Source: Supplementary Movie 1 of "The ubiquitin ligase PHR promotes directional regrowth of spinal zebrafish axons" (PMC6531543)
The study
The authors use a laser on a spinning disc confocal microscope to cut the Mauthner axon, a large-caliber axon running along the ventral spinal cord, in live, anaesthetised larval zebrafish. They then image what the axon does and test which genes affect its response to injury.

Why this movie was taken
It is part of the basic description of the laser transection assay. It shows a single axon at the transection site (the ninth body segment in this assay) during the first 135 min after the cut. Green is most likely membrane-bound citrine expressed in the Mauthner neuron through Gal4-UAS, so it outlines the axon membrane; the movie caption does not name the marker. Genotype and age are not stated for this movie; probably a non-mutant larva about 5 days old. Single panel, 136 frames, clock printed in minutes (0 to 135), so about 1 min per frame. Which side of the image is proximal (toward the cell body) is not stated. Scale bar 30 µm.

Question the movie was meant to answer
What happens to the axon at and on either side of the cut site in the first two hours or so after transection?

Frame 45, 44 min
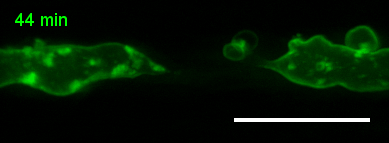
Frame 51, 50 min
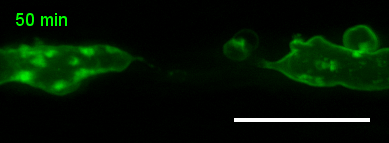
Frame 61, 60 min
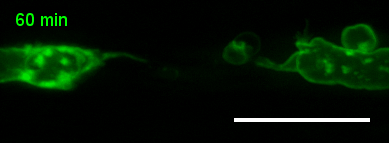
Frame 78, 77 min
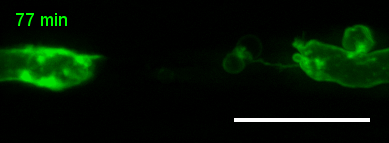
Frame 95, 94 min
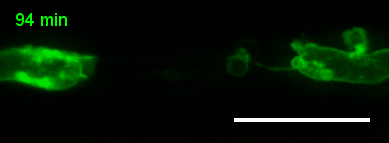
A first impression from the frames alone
The cut ends close by forming a new membrane boundary inside the old axon outline and discarding the outer sleeve, at least twice in one stump. Seen: a curved membrane line appears across the interior of each stump, several micrometres behind the existing outline. In the finer-grained stump it becomes a smooth dome by 57-58 min and the neck beyond it collapses to a thread. The coarse-grained stump forms nested arcs at 55-60 min, then a second septum from about 75 min that sharpens by 88 min. A dim sleeve remains outside it until it collapses at about 102 min. Established: cut axons are usually described as resealing by end constriction, vesicle plugs or membrane patches. Inference: a shrinking gel-like core may peel away from the surface membrane and acquire a new membrane face, like plasmolysis followed by resealing, and may repeat when the first face fails. A large vacuole wall or an overlapping fold could look similar in this view.

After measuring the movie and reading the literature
Cut axon forms a wall inside its tip
In one of two ends of a single cut zebrafish nerve fibre, a curved membrane line forms across the inside of the tip about 55 minutes after the cut and becomes the new rounded end when the old tapering tip shrivels; whether it is a true seal was not tested.

The tests that would prove a seal (dye exclusion, cytosol label, depth) are not in this material, and a test for a vacuole's back wall did not exclude one. What follows concerns shape, in two stumps of one axon.

After a large axon is cut its open end must be closed. The source paper says both Mauthner stumps reseal within an hour and gives no mechanism. The first reader saw curved lines inside each stump. They are there.

The right stump is the clear case, 1 of 2. Its end is a smooth funnel until about 50 min. By frame 55 a continuous line crosses the interior, with a ridge in 16-19 of 19 rows through frame 64 and a prominence reaching 53 grey levels, against at most 3.5 earlier. It hardly moves while the neck beyond it narrows from 4.6 to 0.9 µm, most abruptly at frames 64-67. The line is then the end of the stump. So the final face was laid out about ten minutes before the old tip collapsed. An earlier start, between two granules at frames 49-50, is only suggestive, because granules alone give similar traces.

The left stump is less tidy. It first closes as a rounded tip at 48-49 min. That face fades as an inner arc brightens, then several arcs stack and merge into a cap. No discarded sleeve is shown there. After about 78 min the bright face draws back while the outer edge stays put for some twenty minutes; the faint, rimless zone between them collapses at about 102 min. This could be a core pulling away from its old covering, or a thin veil. Thus 'at least twice in one stump' is not established: 1 of 2 left episodes fits.

The main rival is a large vacuole whose front wall becomes the end. Ridges 6-7 µm behind the dome look like granules but could hide its back wall. A constriction is less favoured, since the lower outline has no notch when the line becomes continuous; the upper outline was not measured. Cause and mechanism are untested.

No other movie opened shows an early cut end. Fig. 1f is a single still with a blunt right end; Fig. 6 and Supplementary Figs 4-5 do not show the first two hours.

A partition across a cut axon was proposed for the cockroach, and a 2023 review calls it undocumented, favouring vesicle plugs or patches. What remains new is a live vertebrate time course of partition-like closure in one stump, which could also be the end product of a wound vesicle.

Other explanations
1) Front wall of a large vacuole or wound vesicle that becomes the end face as the rest merges (about 0.25 right, about 0.4 left first episode). For: clear granule-free zone, lower double contour, candidate ridges at x=324-329 in 5 of 5 row bands, nested arcs on the left. Against: those ridges look granular by eye, and the mid-row profile just behind the dome is flat (42-47).
2) Infolding or ring constriction of the outer membrane (about 0.15). For: the neck is cinching; a shoulder is present by frames 58-64. Against: no notch in the lower outline when the line becomes continuous at frame 55.
3) Projection of a blunt end with a tail at another depth (about 0.1). The Methods mention maximum projections but not for this movie. Against: funnel walls meet both sides of the dome.
4) Left second zone is an outgrowing veil or thin sheet rather than a remnant (about 0.35). For: no bright rim, hung between a spine and a spur. Against: its outer edge stays where the old end was.
5) Noise, compression or splice: rejected from frame 55 on (about 8-15 times the null, many frames); not fully rejected for the faint line at frames 49-54.

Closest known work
NEAREST, PMC10050709 (opened): a 2023 review that draws sealing of a cut axon by 'a membranous partition' (its Fig. 1C), proposed for the cockroach giant axon from electrical recovery and low-resolution phase contrast (Yawo & Kuno 1983, 1985), and dismisses it as undocumented in favour of vesicle plugs or a large wound-vesicle patch. Same: a wall across the axon behind the cut. What is left as new: a live time course in a membrane-labelled vertebrate axon, in one stump, from internal line to end face with loss of the tip outside. It lacks the electrical or dye evidence and does not separate partition from wound-vesicle patch.
PMC5924401 (opened): dye exclusion in lamprey axons; the largest often take hours to seal. Same: slow sealing of large vertebrate axons. Differs: the passages read report no live membrane shape.
PMC5258718 (opened): Mauthner laser axotomy; keyword passages concern mitochondria and regrowth, not sealing.
PMC6531543: source paper.
Yawo & Kuno, Spira 1993 and Ballinger 1997 are known only through the opened papers.

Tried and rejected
Core versus sleeve brightness as a cytosol test: uninformative with a membrane label. Circle fit to the dome: failed, the row maximum jumped to the outer wall. Rows 55-60 for onset: dominated by the funnel wall. Row-by-row ridge span as an onset test: not specific before frame 55 because granules also span many rows; I withdrew the firm claim of onset at frames 49-50. Back-wall test: did not exclude a vacuole, so the main reading was lowered from 0.65 to 0.5. 'At least twice in one stump': only 1 of 2 left episodes shows an outer compartment collapsing, and that may be a veil. A last literature search was refused.

